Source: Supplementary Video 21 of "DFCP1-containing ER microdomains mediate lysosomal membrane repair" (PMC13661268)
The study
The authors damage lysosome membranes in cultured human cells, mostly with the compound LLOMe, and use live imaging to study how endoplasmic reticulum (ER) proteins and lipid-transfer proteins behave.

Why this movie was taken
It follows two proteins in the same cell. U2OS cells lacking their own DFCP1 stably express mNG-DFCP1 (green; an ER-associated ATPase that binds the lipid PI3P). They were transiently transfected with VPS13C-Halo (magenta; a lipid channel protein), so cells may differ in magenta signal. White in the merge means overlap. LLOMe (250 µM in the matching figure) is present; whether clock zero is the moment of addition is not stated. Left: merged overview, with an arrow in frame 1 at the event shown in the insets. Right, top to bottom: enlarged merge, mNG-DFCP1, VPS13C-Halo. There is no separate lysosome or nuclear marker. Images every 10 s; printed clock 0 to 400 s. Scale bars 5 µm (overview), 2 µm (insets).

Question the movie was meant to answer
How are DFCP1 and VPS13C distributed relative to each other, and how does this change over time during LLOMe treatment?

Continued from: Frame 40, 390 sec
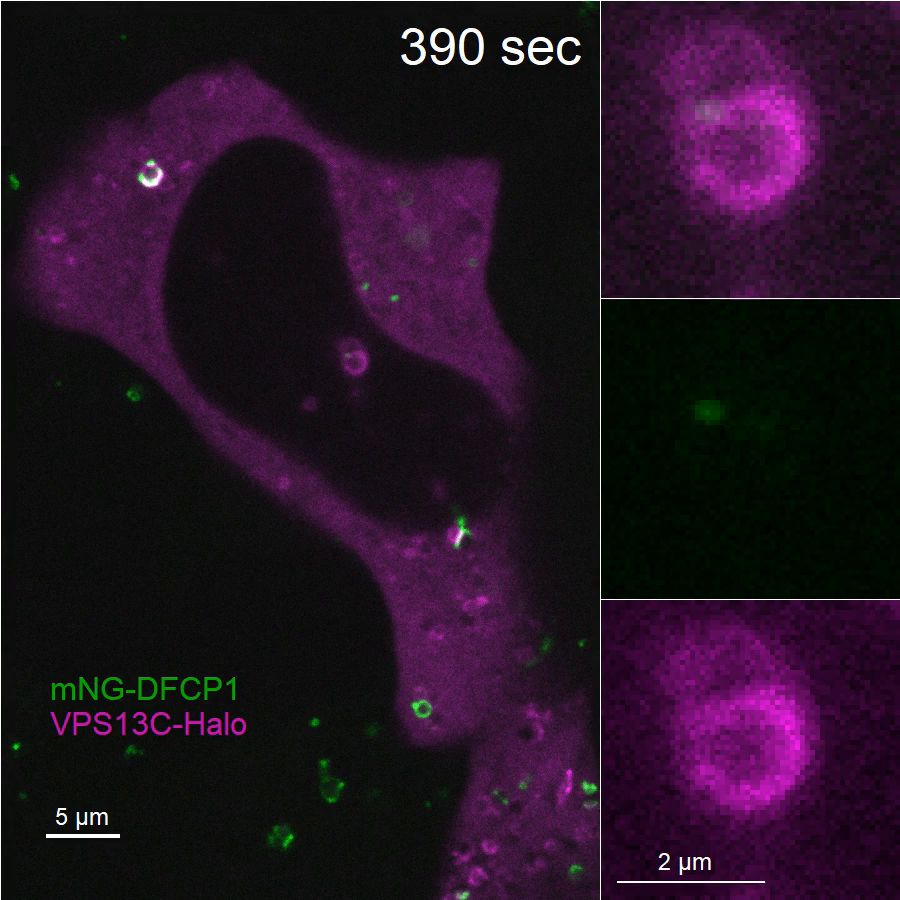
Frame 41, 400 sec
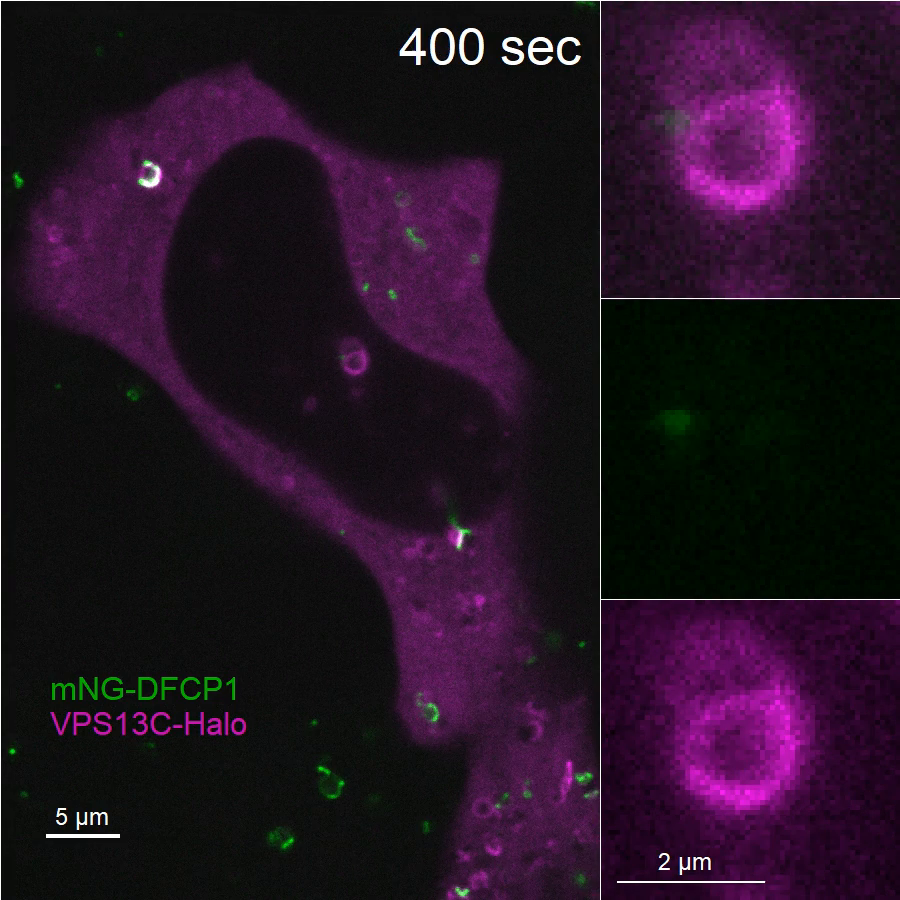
The damaged vesicle ends the movie with VPS13C around nearly its whole rim and DFCP1 almost absent. VPS13C now fills in where the DFCP1 spot sat at 390 s, while the spot shifts about 0.4 µm outward to the rim's outer edge, near the abutting dimmer vesicle. This weakens the idea that the spot was a remnant capping a bare stretch of membrane. It could be leaving the vesicle, or belong to apposed ER or the neighbouring vesicle, although the clearer lumen suggests a change in view too.

DFCP1 persists elsewhere: across the nucleus it still overlaps VPS13C in a C-shaped rim with DFCP1-rich tips, and at the nucleus's lower end the shared bar keeps its DFCP1-only extensions. Overall, DFCP1 and VPS13C first co-enrich, then partly segregate, and VPS13C outlasts DFCP1 on the marked vesicle. Whether this reflects displacement, PI3P loss or membrane repair cannot be determined without markers for these.

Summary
LLOMe damages lysosome membranes. In other work, VPS13C bridges ER and lysosome and is thought to deliver lipid, while ER-associated DFCP1 binds PI3P. The marked vesicle is probably a damaged lysosome. At 0 s, VPS13C already coats it as a nearly complete ring, with one DFCP1 spot. DFCP1 then builds at two sites (40–110 s), and VPS13C concentrates at both, later at the second. By 150 s the two proteins extend together as arcs, and at 160 s DFCP1 peaks, nearly nine times its starting total, as an almost complete ring. From 180 s they partly segregate: DFCP1 spots flank a VPS13C-rich patch, and the VPS13C-rich stretch between them grows from about a third of the rim (180–190 s) to three quarters (300 s) while the pattern turns round the vesicle. DFCP1 falls to about two thirds of its peak by 230–250 s, under half by 270 s and a fifth by 300 s. By 400 s it is almost absent and VPS13C forms a fairly even ring. Total VPS13C on the vesicle changes little, so it mainly rearranges. Tilt and focus affect individual steps. Other vesicles remain DFCP1-rich at 400 s, so each follows its own timing.

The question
The movie answers this clearly for sequence on one vesicle, but only partly for mechanism. VPS13C is present before DFCP1 becomes extensive (0 s). The proteins then co-enrich in shared domains (80–150 s). Next they become partly complementary, with DFCP1 at the ends of VPS13C-rich patches (180–210 and 270–280 s), although overlap and a brief near-continuous DFCP1 lining (250 s) interrupt this. Finally VPS13C remains while DFCP1 nearly disappears (330–400 s). A vesicle across the nucleus repeats the early order: it gains a VPS13C ring by 110 s with only a small DFCP1 spot, and a broad DFCP1 domain grows on it from 260 s. First recruitment to the marked vesicle was not captured. Single-plane imaging cannot fully separate redistribution from turning, and the movie cannot show whether VPS13C displaces DFCP1 or both follow another change.

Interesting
1. DFCP1 may form a ring that starts small, sweeps over the vesicle as the edge of a VPS13C-rich patch, and closes on the far side. Starvation omegasomes also expand and constrict, lasting about 330 s on average [PMC10329651], much like the roughly 330 s of DFCP1 here. The two may share a cycle driven by PI3P; in a companion movie, SAR405 blocked DFCP1 accumulation. Confidence is moderate. Fast volumetric super-resolution with ER and PI3P markers, and VPS13C knockout, would test it.

2. VPS13C starts and ends as a fairly even ring but passes through bright caps. It may have two binding states, perhaps a general Rab7-dependent coat and a transient, denser contact. In a companion movie, cells lacking DFCP1 also show uneven VPS13C caps, so DFCP1 is probably not essential for them. The pattern is clear; the interpretation is speculative. Photobleaching recovery of ring and cap, with Rab7-binding mutants, would test it.

3. In neighbours without visible VPS13C-Halo, DFCP1 rings become knobbly and break into spots or bars (270–300 s). DFCP1 may cluster on its own, perhaps depending on its ATPase activity, which in other work is needed to constrict large omegasomes [PMC10329651]. I am fairly sure tagged VPS13C is not needed, but endogenous protein may act. ATPase-mutant DFCP1 in VPS13C-knockout cells would test both.

